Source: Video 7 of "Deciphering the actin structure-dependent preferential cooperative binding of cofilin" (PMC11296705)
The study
The authors use HS-AFM on purified proteins, without cells, to follow the helical shape of single actin filaments in solution and how the actin-binding protein cofilin interacts with them.

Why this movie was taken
It tests filaments held tightly to their support, which is meant to restrict their twisting. Rabbit skeletal actin filaments lie on a mica-supported lipid bilayer of DPPC/DPTAP (75/25 wt%), more positively charged than the 90/10 bilayer used for loosely held filaments in companion movies. The buffer contains 2000 nM human cofilin 1 and 0.5 mM ATP. Nothing is fluorescent: the image is surface topography, with brighter meaning taller. Bare actin has crossover peaks about 36 nm apart (the half helical pitch); earlier work found cofilin-covered stretches 1-2 nm taller, with peaks about 25% closer together. Single panel. Scale bar 25 nm. Imaged at 2 frames per second, played at 10. The printed clock is time since cofilin addition, from 1546.5 s to 3408.5 s; this span exceeds what the number of distinct frames would cover at 2 per second, so expect jumps in the clock.

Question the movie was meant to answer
When filaments are held tightly to the membrane, does cofilin bind to them, and if so where, for how long and over what extent?

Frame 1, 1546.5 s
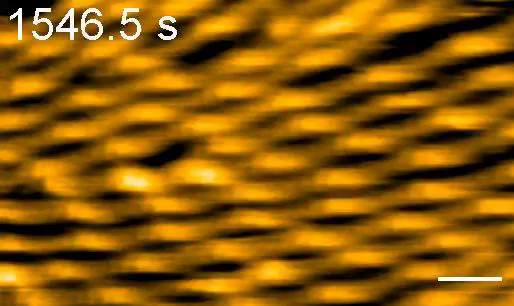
These are purified actin filaments packed side by side and held electrostatically by a strongly positive lipid bilayer, bathed in 2 µM cofilin. Each filament is a two-stranded helix whose strands cross about every 36 nm, and each crossover stands up as a peak. In other work, cofilin binds between neighbouring subunits, preferring ADP-actin, and overtwists the helix, which shortens the half pitch and favours further binding next door, so clusters grow. Overtwisting requires the filament to rotate about its axis, and tight adhesion should resist that. The experiment asks whether cofilin can still bind, and whether its clusters can persist and spread.

After nearly 26 minutes in cofilin, most of the filaments still look bare: they are continuous, and their crossovers are of similar height and mostly 31-38 nm apart. One filament in the left half differs. Two adjacent crossovers stand clearly taller than their neighbours and lie only about 28 nm apart, close to the 25% shortening known for cofilin-decorated actin. This is probably a small cofilin cluster already in place, though bare actin on a looser bilayer can also show an occasional half pitch this short [PMC4337605], and a single frame cannot exclude another adsorbed protein. The pair lies beside a small gap where a neighbouring filament seems to end, so packing may be looser there.

A crossover cut by the left edge, in the lower half, is about as tall as the pair, but its pitch cannot be judged. An isolated, slightly tall peak near the lower edge is weaker evidence.

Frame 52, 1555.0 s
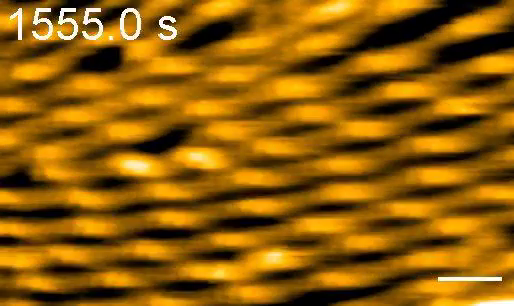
The raised pair of crossovers on the left-hand filament stays in place throughout these 8.5 s, without spreading to the next crossovers or breaking the filament. Its peaks remain taller than those of the surrounding filaments and only about 25-27 nm apart, against about 35 nm on bare stretches. This persistence strengthens the reading of a small bound cofilin cluster over a passing contact. Tight adhesion probably hinders the rotation needed to overtwist adjoining actin, but so short an interval cannot separate blocked growth from slow growth.

The raised crossover near the lower edge also persists, fluctuating in height, and a slightly raised neighbour lies about 29 nm away. It could be a second, smaller cluster, though I cannot be sure both peaks belong to one filament. The tall crossover at the left edge holds for about 7 s, to 1553.5 s, then looks ordinary from 1554.5 s, as if whatever raised it had left. By contrast, a right-hand crossover is sharply taller for only a scan or two at a time, around 1547.5, 1552.5 and 1554.5 s, and ordinary between. Such repeats at one site fit fleeting contacts or a locally mobile filament better than random scan noise. Most filaments still look bare.

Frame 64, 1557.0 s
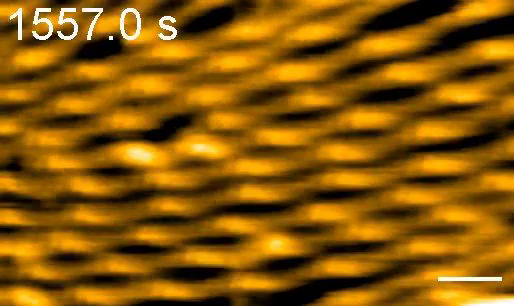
The small cluster on the left-hand filament holds, while contacts elsewhere look short-lived. Its two tall crossovers remain about 24-26 nm apart, with ordinary peaks on either side. Cofilin here is probably stabilised by neighbouring bound cofilins and locally overtwisted actin, but two more seconds cannot show whether adhesion blocks its growth.

On the right, the crossover that had spiked before becomes very tall again at 1555.5 s along only a thin strip, is modestly raised at 1556.5 s and nearly ordinary by 1557.0 s. A molecule may have touched the filament and left, or been pushed off by the tip. The distance to the neighbouring crossover is not visibly shortened, so I would not call this a cluster; the thin strip could partly reflect motion during the scan.

The raised crossover near the lower edge peaks at 1556.5 s, then falls but stays taller than most. Its slightly raised neighbour now looks ordinary, which weakens the idea of a second cluster spanning both peaks.

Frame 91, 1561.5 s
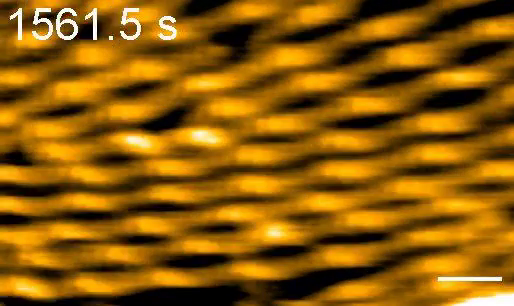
The small cluster on the left-hand filament has now lasted 15 s without visibly growing, shrinking or severing its filament. Its two tall crossovers stay about 26 nm apart while those beyond them remain ordinary. Because bound cofilins and locally overtwisted actin stabilise each other, loss should be slow. Spreading would require the adjoining, tightly held actin to rotate, so adhesion may be stalling it, though slow growth remains possible.

One right-hand crossover flickers instead: it is tall at 1557.5 and 1558.5 s, ordinary at 1559.0 s, tall again at 1559.5 s, then only modestly raised. Recurrence at one site makes pure scan noise less likely. Cofilin may repeatedly bind and leave, but a loosely attached molecule or a locally mobile filament would look similar. Spacing to the next crossover stays near 34-36 nm, so I see no sign of overtwisting there.

The raised crossover near the lower edge also persists, still apparently alone. A brief rise in the lower-left corner at 1559.5 s largely subsides.

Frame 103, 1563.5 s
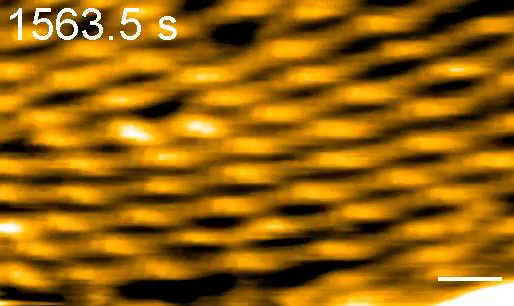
Cofilin may have rebound at a site it left several seconds ago, while the older cluster holds. At the left edge, in the lower half, the crossover that was tall at the start of the movie and ordinary from 1554.5 through 1562.0 s stands very tall at 1562.5 s and stays so at 1563.0 and 1563.5 s. Neighbouring crossovers along that edge do not rise with it, which argues against a general edge effect. Return to the same crossover suggests a preferred binding site, but the edge of the field hides part of the filament, so I cannot tell whether its pitch has shortened.

The lower-edge crossover goes the other way: still tall at 1562.5 s, it weakens at 1563.0 s and is nearly ordinary at 1563.5 s. It had been raised for about 17 s, longer than a passing contact, so if cofilin was bound there it was held fairly well without a tall neighbour. One low scan cannot show that it has gone, because its height has fluctuated throughout.

The two-crossover cluster persists at about 25 nm spacing without spreading. The filaments around it keep their bare appearance.

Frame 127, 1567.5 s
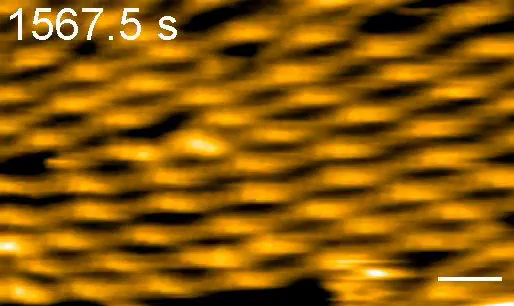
The cluster may be starting to lose cofilin at one end. Both crossovers stay tall through 1566.5 s, but at 1567.5 s the left one is nearly ordinary and the right one, though lower, still stands out. Their spacing remains short, about 23-26 nm, so the actin has not visibly relaxed to the bare pitch. One scan cannot separate cofilin loss from a height flicker.

Farther left, roughly one crossover from the cluster, a gap that has been there since the early scans, and had narrowed, widens again from about 1565.0 s, with a shifting edge. It appears to lie on the same filament or the one beside it. In other work, cofilin severs mostly within half a helix of a cluster boundary [PMC4337605], but a filament end that moves under the tip would also open and close a gap like this.

The lower-edge crossover is tall again from 1564.0 to 1565.5 s, ending about 19 s in which it was raised in nearly every scan, then turns ordinary at 1566.0 s. At 1566.5 s the next crossover, about 29 nm away, becomes tall instead. Cofilin may have left one site and bound the other, though I cannot show that they share a molecule. The left-edge site is low at 1565.0-1565.5 s but tall again from 1566.0 s, so its binding may be intermittent. The streaked, tall spot at the bottom right probably marks loosely held material, not a cluster.

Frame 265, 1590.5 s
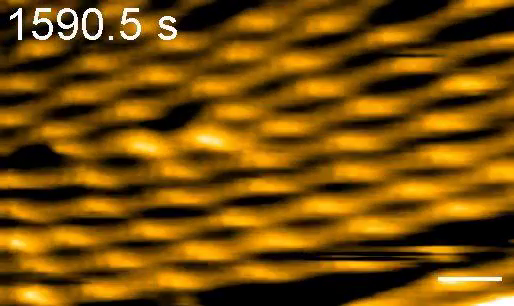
The two-crossover cluster has kept or regained its cofilin. The left peak is lowest at 1568.0 s and climbs back over about 4-5 s, while its partner sags slightly and recovers with it; both are tall by 1573.0 s and stay so to 1590.5 s, still about 26 nm apart. So gradual a dip was more than one noisy scan. Partial cofilin loss and rebinding would fit, as would a brief local sag of the filament. The intervals flanking the pair are about 30 nm, at the short end for bare actin here, where the mean is 35 nm. After 44 s the cluster has not spread, which fits adhesion resisting overtwisting beyond it. The gap to its left has not clearly lengthened, so I see no progressive severing there.

At the lower right, the outermost filament parts from the array. A gap beside it widens from 1575.0 s, and the filament then appears mostly as broken streaks, as expected if it swings during scanning. At 1588.5-1589.5 s it lies still enough to show a rounded end, then streaks again. It shows no tall, short-pitch cluster beforehand, so weak lateral hold or tip force is likelier than cofilin severing.

The neighbour of the lower-edge crossover rises again at 1568.0 and 1569.5-1571.0 s but is ordinary by 1575.0 s. The left-edge site stays raised, though lower by the end.

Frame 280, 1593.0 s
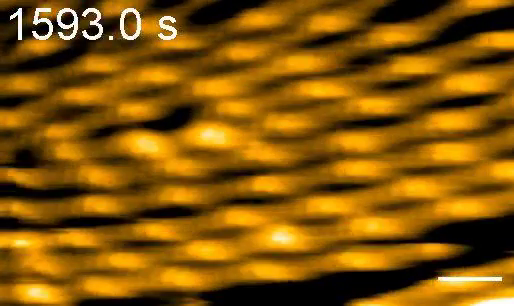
The outermost filament at the lower right again ends in a resolved tip instead of broken streaks. From 1591.0 s its remaining stump lies still in most scans, and the tip stays within a few nanometres through 1593.0 s, near where a rounded end showed at 1588.5-1589.5 s. The loosely held stretch beyond it has probably broken off or swung out of reach, leaving a shorter, better-anchored end. I see no tall, short-pitch cluster at this tip and no steady shortening, so tip force or weak hold still seems likelier than cofilin severing or rapid depolymerisation.

On the next filament inward, one crossover is clearly tall at 1593.0 s. It is the same lower-edge crossover that was raised until 1565.5 s and has been mostly ordinary since. Cofilin may be rebinding at a favoured place about 27 s after leaving, but one scan cannot show that it will stay. Its distances to its neighbours, about 29 and 36 nm, have not visibly changed, so there is no sign of new overtwisting.

The two-crossover cluster persists unspread, about 26-27 nm apart. The gap to its left is smaller in the last scan, within its earlier range, which gives no support to progressive severing there.

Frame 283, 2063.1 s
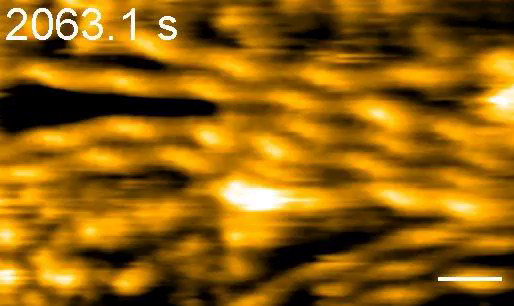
Nearly eight minutes are missing here, and the filaments now run at a different angle with no landmark from before. This is probably another area of the membrane, so the fate of the long-lived cluster is unknown.

After 34 minutes in cofilin, many filaments here still keep their bare helix, with crossovers roughly 30-37 nm apart. Two candidate clusters stand out: a pair of tall crossovers about 25 nm apart near the inner end of the large gap, and another pair about 27 nm apart at the lower right. Both would fit small cofilin clusters that overtwist actin only locally, but one scan cannot show persistence, and crowding makes it hard to assign peaks to a single filament. On the right, a single crossover is just as tall, though its neighbours lie at about 32 and 36 nm, so it shows no clear overtwisting.

A much taller, streaked body near the centre could be heavily bound cofilin or adsorbed, loosely held protein. At the lower left, irregular globular material replaces continuous filaments. It may be actin fragments or protein aggregates, but I cannot attribute it to cofilin severing without having seen filaments break.

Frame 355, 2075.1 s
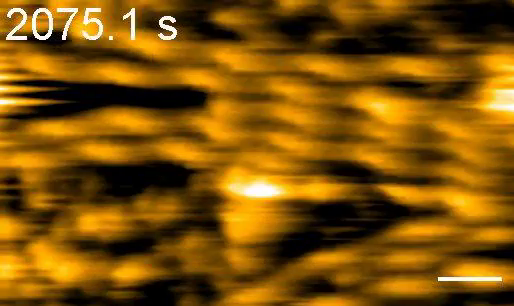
One of the two candidate cofilin clusters is gaining support and the other is losing it. At the lower right, the paired crossovers remain distinguishable at 26-27 nm spacing through most of these 12 s, as expected if bound cofilins stabilise one another on locally overtwisted actin. They look lower by 2075.1 s, but that scan is streaked, so I would not infer unbinding. Near the inner end of the large gap, the crossover nearest the gap stays tall to 2072.6 s and then turns ordinary. Its partner is already ordinary from 2066.1 s. Cofilin may have left the two crossovers one after the other, or the site may be locally mobile. The single right-hand crossover stays tall in every scan.

The filaments flanking the gap keep near-35 nm crossovers, so no overtwisting has spread there. By 2075.1 s, streaked material reaches into the gap from the left edge, probably a mobile filament end or loose protein moving during scanning.

The tall central body stays in place and looks firmly held, which weakens my suggestion of loosely held protein, but its identity remains unresolved.

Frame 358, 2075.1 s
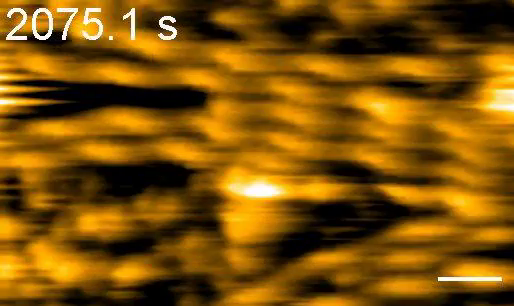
The filaments and anything bound to them show no change here, because the clock still reads 2075.1 s and the topography is the same in every detail. This is the same scan held on screen, so no new time has passed for cofilin to bind, leave or spread. Even a static filament would show small height differences between separate scans.

The repeat therefore adds nothing to the persistence of the candidate cluster at the lower right or of the tall central body, and it cannot show whether the streaked material entering the gap is still moving. The last real evidence remains that most tightly held filaments keep a bare-looking helix after more than 34 minutes in cofilin, with at most one small, short-pitch candidate cluster still supported in this area.

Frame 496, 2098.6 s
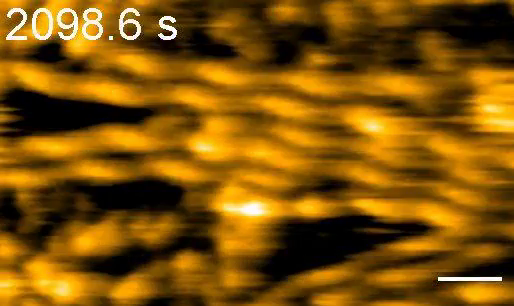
The filaments mostly stay bare, while a few sites switch between tall and ordinary. The crossover nearest the inner end of the large gap is ordinary at first, tall from 2081.1 to 2086.6 s, ordinary for about 3 s, then tall from 2090.1 s on. Its partner, about 27 nm away, stays ordinary until about 2093 s and then rises repeatedly for a scan or two. These bouts of seconds fit a small, unstable group of cofilins that binds and leaves, though local movement of the filament could also raise and lower a crossover. On the right, the single tall crossover persists throughout, but its spacings of about 32 and 36 nm show no clear overtwisting.

The lower-right pair keeps its 26-27 nm spacing but is lower, only modestly above bare peaks. A further peak and the tall central body lie at similarly short intervals. They may all belong to one cofilin-decorated filament, though crowding makes that uncertain. Filaments nearby keep crossovers of 30-37 nm.

The large gap clears of streaks by 2090.6 s, so the mobile material probably left or moved out of reach. Between 2090.6 and 2094.6 s, low material fills 15-20 nm of its inner end. A shifted filament end or adsorbed protein is likelier than regrowth, and nothing here shows severing.

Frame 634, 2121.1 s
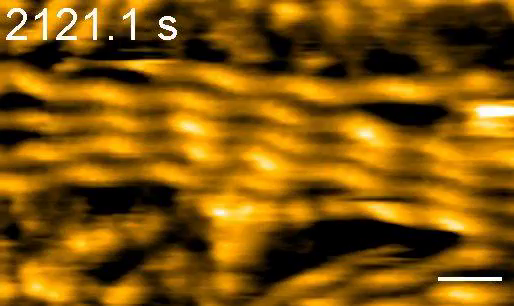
A filament swings or slides into the large gap, restoring the side-by-side packing almost at once. The gap is still empty at 2103.1 s; one scan later, at 2103.6 s, a filament spans it, and it then stays, with crossovers roughly 31 nm apart. About 70 nm of filament in half a second is far too fast for polymerisation, so the charged membrane has probably captured a loose filament, perhaps the streaked material that swept the gap at 2100-2102 s. On the right, a smaller gap opens at about 2109 s and persists with fluctuations, so hold is uneven even on this bilayer. At the end, from 2119.6 s, the wedge at the lower right lengthens by about 15 nm as the outer filament parts from its neighbour, its end now a free, streaked tip.

Cofilin's best candidate clusters remain small. The lower-right pair stands out again from about 2103 s at 26-29 nm spacing, so its earlier dimming probably was not loss. Near the inner end of the former gap, one crossover of the pair is now steadily tall, and its partner about 27 nm away still switches on and off every few seconds. A third crossover, where the new filament meets the old end, becomes tall at 2102.6 s, just before the gap fills, and stays tall. It may be bound cofilin or a raised joint between filament ends. No site visibly spreads. The tall central body is lower in the last scans, too briefly to infer unbinding.

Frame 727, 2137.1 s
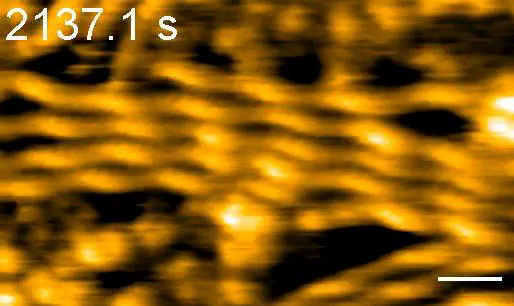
Cofilin, if it is what raises these sites, stays in small patches while the filaments rearrange around them. The pair beside the former gap keeps its 25-27 nm spacing, with one crossover steadily tall and its partner still switching on and off. The tall crossover at the former gap's end also persists, somewhat lower by 2137 s. The lower-right pair holds at about 27-29 nm. On the right, the single tall crossover persists in every scan, so whatever raises it is firmly bound, but no tall neighbour has formed. Most other crossovers remain 30-36 nm apart, so I see no spreading of overtwisted actin. The tall central body is bright again from 2124.1 s; its earlier dip was a flicker.

At the lower right, the outer filament of the wedge loses and regains its end. From 2121.6 to 2127.6 s it stops bluntly about 20 nm short of where it reached before, and the wedge lies open beyond it. From 2128.6 s the missing stretch reappears as a free end, arches across the opening and by 2131.6 s lies against its neighbour again, closing the narrow end. A loose end that swings out of reach and is recaptured by the charged membrane explains this better than severing followed by regrowth, and no tall, short-pitch cluster marks the place.

A tall mass at the right edge, streaked at first, resolves into two lobes by 2137.1 s. This could be bound cofilin or a protein aggregate; the filament beneath is not resolved.

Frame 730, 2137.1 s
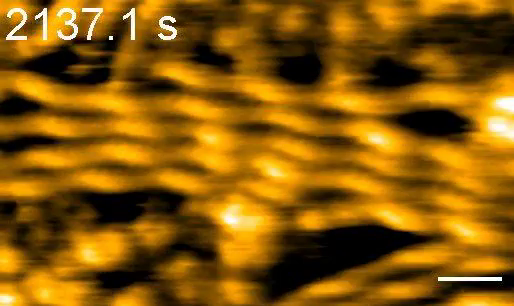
The filaments and whatever is bound to them show no change, because the clock still reads 2137.1 s and every crossover has the same height and position as before. This is one scan held on screen, so cofilin has had no further time to bind, leave or spread. The unchanging heights of the pair beside the former gap, where one crossover had been fluctuating from scan to scan, therefore do not mean that binding there has steadied.

Nor does the hold show whether the two-lobed mass at the right edge is firmly attached, or whether the lower-right wedge would go on closing. The last independent evidence, more than 35 minutes into cofilin exposure, is still of mostly bare-looking helices with a few small candidate clusters that have not visibly spread.

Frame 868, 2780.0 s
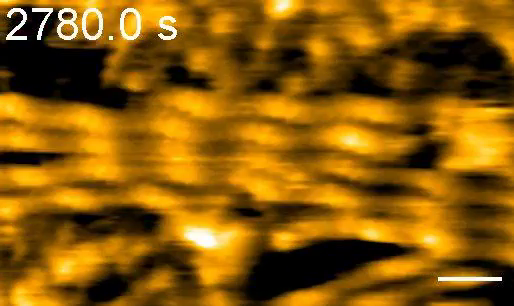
Cofilin-like decoration still has not spread, even after a jump of more than ten minutes in the clock. This is the same area, since the tall central body, the lower-right gap and the right-hand tall crossover all remain. At 46 minutes in cofilin, most filaments are unbroken, with crossovers about 32-36 nm apart, so widespread overtwisting has not occurred.

One filament has changed. The one carrying the right-hand tall crossover was continuous at 2137.1 s, but now stops about 20-25 nm beyond it, with bare membrane between its end and the right-edge mass. In other work most cofilin severing falls within half a helix of a cluster boundary [PMC4337605], and this break would fit, but it happened unseen, and the tip or the mass could equally have broken the filament or shifted its far part.

The lower-right pair keeps 25-28 nm spacing, making it the best candidate for a durable small cluster, although the unseen interval could hide loss and rebinding. In the former pair near the middle of the array, one crossover stays tall to 2778.5 s and then fluctuates, mostly lower, to 2780.0 s. Its partner now looks ordinary in nearly every scan and lies about 29 nm away.

On the left, neighbouring filaments' crossovers now line up more nearly side by side. Interlocked packing could add to membrane adhesion in resisting rotation, though this is a guess. At the upper left, oblique filament pieces come and go until about 2774 s, then mostly disappear, probably poorly held. The right-edge mass persists with a changing outline.

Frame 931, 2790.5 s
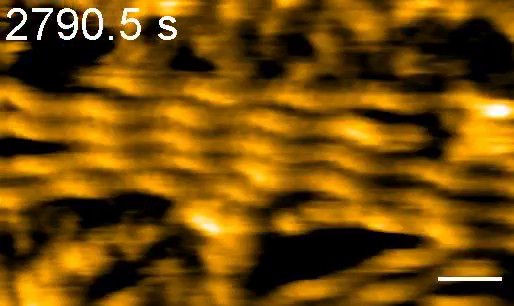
The filaments keep their bare helix while a few raised sites come and go, so cofilin still appears unable to spread. The near-aligned crossovers on the left stay about 32-35 nm apart, still without visible overtwisting.

Near the middle of the array, the crossover that had dimmed rises again from 2782.5 s and stays raised. A dip of about 3.5 s, with partial rises within it, fits cofilin leaving and rebinding or a local height flicker. A second peak about 23 nm away stands out only around 2788.5 s and may lie on another filament.

The lower-right pair keeps roughly 25 nm spacing and is lower by 2790.5 s, though still slightly above bare peaks, so this is not clear unbinding.

The filament carrying the right-hand tall crossover still ends beside the gap near the right-edge mass. That end does not visibly recede, so neither progressive severing nor rapid depolymerisation is evident. Space between this filament and its upper neighbour is clear at 2786.5 and 2790.5 s, suggesting slight lateral movement.

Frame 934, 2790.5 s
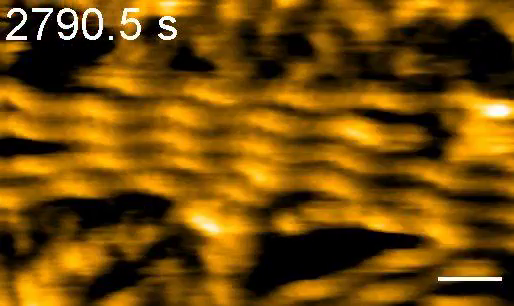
The filaments and anything bound to them show no change, because the clock still reads 2790.5 s and every crossover keeps the same height and position. This is one scan held on screen, so cofilin has had no further time to bind, leave or spread.

The hold therefore cannot show whether the raised crossover near the middle of the array is stably occupied or still flickering, nor whether the filament end beside the right-hand gap stays put. The lower-right pair's reduced height also remains a single observation, not evidence of lasting cofilin loss. The last independent evidence, about 46.5 minutes into cofilin exposure, is still of tightly held filaments with mostly bare-looking helices and a few small candidate sites. That fits adhesion resisting the rotation that overtwisting needs, but does not prove it.

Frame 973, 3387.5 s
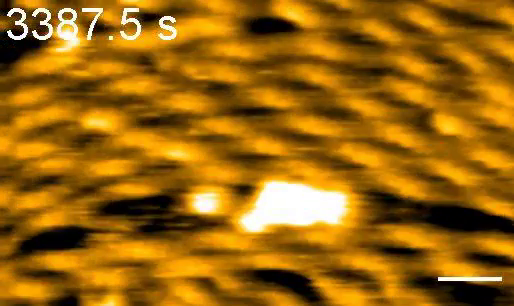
The tightly held filaments in this area still show a bare-looking helix after 56 minutes in cofilin. Nearly ten minutes are missing and no earlier landmark remains, so this is probably a new patch of membrane, and the fate of the lower-right pair is unknown. The filaments curve together in register, mostly unbroken, with crossovers roughly 32-38 nm apart, so I see no widespread overtwisting.

Cofilin may occupy two sites in the left half. One crossover is already raised at 3382.0 s; another, ordinary then, rises by 3383.0 s and stays up for over 4 s, though lower by the end. They seem to lie on different filaments, and neither has a clearly shortened pitch, so these look like small contacts rather than one spreading cluster. A right-hand crossover is raised only at 3387.5 s, too briefly to interpret.

The filaments part around a very tall, stationary body about 40 nm long, with a smaller one beside it. Protein aggregates are likelier than cofilin decoration, which adds only 1-2 nm.

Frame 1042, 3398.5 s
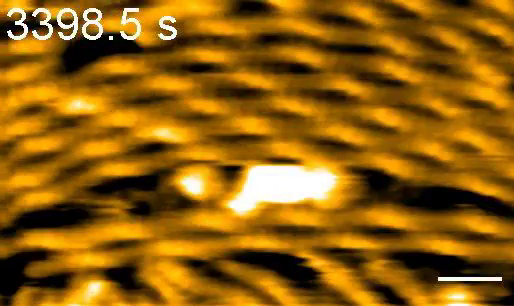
Cofilin's best candidate sites here look more durable than brief contacts. Both raised crossovers in the left half stay tall in every scan, giving about 16 s of observation since each was first seen, although they shift with the whole array. Neither gains a persistent tall neighbour or a clearly shortened pitch. Small occupied sites that cannot overtwist adjoining, tightly held actin would behave this way, but another firmly bound protein remains possible.

A third crossover, about 22 nm left of the upper site, switches on and off: it is tall at 3389.0-3390.0, 3392.0 and 3396.0-3397.0 s and fully ordinary between. Such all-or-none bouts of 0.5-1.5 s at one place fit repeated short binding. The peak probably lies on a neighbouring filament, so the short distance need not mean overtwisting. The right-hand crossover is ordinary by 3389.5 s, consistent with a fleeting contact or a height flicker.

Adhesion remains uneven: filaments at the upper left part from 3397.0 s, opening a gap about 30 nm long, while low, streaked material left of the smaller tall body keeps changing, probably a poorly held filament stretch. No tall, short-pitch cluster precedes the parting, so lateral movement is likelier than severing.

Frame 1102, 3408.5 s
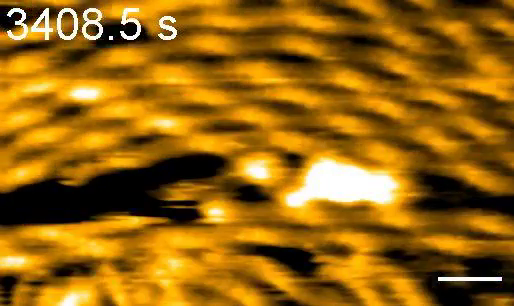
The two tall bodies and the low, poorly resolved stretch behind them jump together along the corridor between filaments. Between the scans at 3398.5 and 3399.0 s the larger body moves about 20 nm to the right, gains another 3-4 nm by 3400.0 s and then stays put, while cofilin's two candidate sites above shift by only a nanometre or so. Aggregates attached to a weakly held filament, moved by the tip, would explain such a step. Bare membrane opens behind them, and a filament end on its upper border stays in place from 3402.0 s. No tall, short-pitch cluster precedes this, so movement or mechanical breakage is likelier than cofilin severing.

Cofilin's two sites persist, for about 26 s since each was first seen. The third crossover, about 22 nm from the upper site, is tall at 3402.0-3402.5 s, ordinary for two scans, then tall from 3404.0 to 3408.0 s, its longest bout yet, before dimming. If it shares that filament, it could be a small overtwisted cluster, though a neighbouring filament still seems likelier.

After nearly 57 minutes, most tightly held filaments still look bare, consistent with adhesion limiting cofilin's spread.

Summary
Cofilin binds between actin subunits and overtwists the helix, so a cluster can grow only if neighbouring actin rotates. Here a strongly charged bilayer holds the filaments side by side, which should resist that rotation. From 1546.5 to 1593.0 s, one filament carried a probable two-crossover cluster: taller peaks about 26 nm apart, against a mean of 35 nm (range 31-40 nm) on bare filaments. Its left peak sagged for about 4-5 s from 1567.5 s and recovered, and the cluster neither spread nor severed its filament. Single crossovers elsewhere were raised for anything from one scan to about 30 s, and some rose again at the same place. In another area (2063.1-2137.1 s), a right-hand crossover and a lower-right pair stayed raised while a pair near the middle switched on and off; a loose filament was captured into a gap within one scan at 2103.6 s, and another lost and regained its end between 2121.6 and 2131.6 s. That area at 2757.0-2790.5 s still showed mostly bare helices, though the filament with the right-hand tall crossover had broken or shifted just beyond it, unseen. In a probably new area (3381.0-3409.0 s), two single tall crossovers lasted about 26 s or more, while aggregate-like bodies jumped about 20 nm between two scans. After nearly 57 minutes in cofilin, most resolved filaments still looked bare.

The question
The movie answers this partly. Cofilin probably does bind tightly held filaments, but sparsely, at scattered single crossovers or pairs. The best case is the left-half pair at 1546.5-1593.0 s: it covers two crossovers, lasts at least 46 s, and is already present at the start. The lower-right pair, 25-28 nm apart, was seen for 74 s (with a low spell) and again more than ten minutes later; the right-hand crossover likewise, without a shortened pitch. Other sites stayed raised from 0.5 s to about 30 s. No cluster visibly spread. That is a strong contrast with loosely held filaments: in the companion movie on the 90/10 bilayer, packed filaments in only 300 nM cofilin become tall over many consecutive crossovers within about two minutes, and their spacing falls from about 35 to 29 nm; in other work 1 µM cofilin decorated such filaments fully [PMC4337605]. Adhesion is therefore the likely cause, but height cannot identify cofilin by itself, clock jumps hide whole lifetimes, this movie has no cofilin-free stretch, and changing the lipid charge could also alter how much cofilin is free near the surface.

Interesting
1. The first cluster stayed the same size for 46 s, growing at neither end. On loosely held actin at 75 nM cofilin, a cluster took in new crossovers over tens of seconds, and the pitch next to it shortened before the peak rose [PMC4337605]. Here the flanking intervals were about 30 nm, at the short end of the bare range, without becoming tall. Overtwisting may leak slightly past the boundary and then stall against torsionally clamped actin. I am moderately sure of the stall, less of the cause. Varying DPTAP on otherwise identical bilayers, with labelled cofilin to confirm identity, would test it.

2. Several crossovers switched between tall and ordinary at the same place: one right-hand site rose for single scans from 1547.5 to 1590.0 s, a mid-array site in bouts of seconds at 2063.1-2137.1 s, and one in bouts of 0.5-4 s at 3389.0-3408.0 s. In other work a single bound cofilin-rod gave no detectable change in height or pitch [PMC4337605], so a tall crossover may mean several cofilins arriving and leaving together, a group too small to become stable. Local filament movement is the alternative. My confidence is low. Cofilin titration and a cofilin-free control would separate these; bouts should become more frequent with concentration.

3. Neighbouring filaments' crossovers came nearly into line on the left around 2780.0 s, and adjacent filaments ran in register near 3382.0 s. Interlocking helices might resist rotation as the membrane does, and fascin bundling slows the start of cofilin clusters up to 100-fold [PMC10949937]. Yet in the loosely held companion movie, closely packed filaments were decorated side by side, so packing alone does not block cofilin. I think adhesion matters more. Comparing isolated and packed filaments at the same lipid charge would test it.

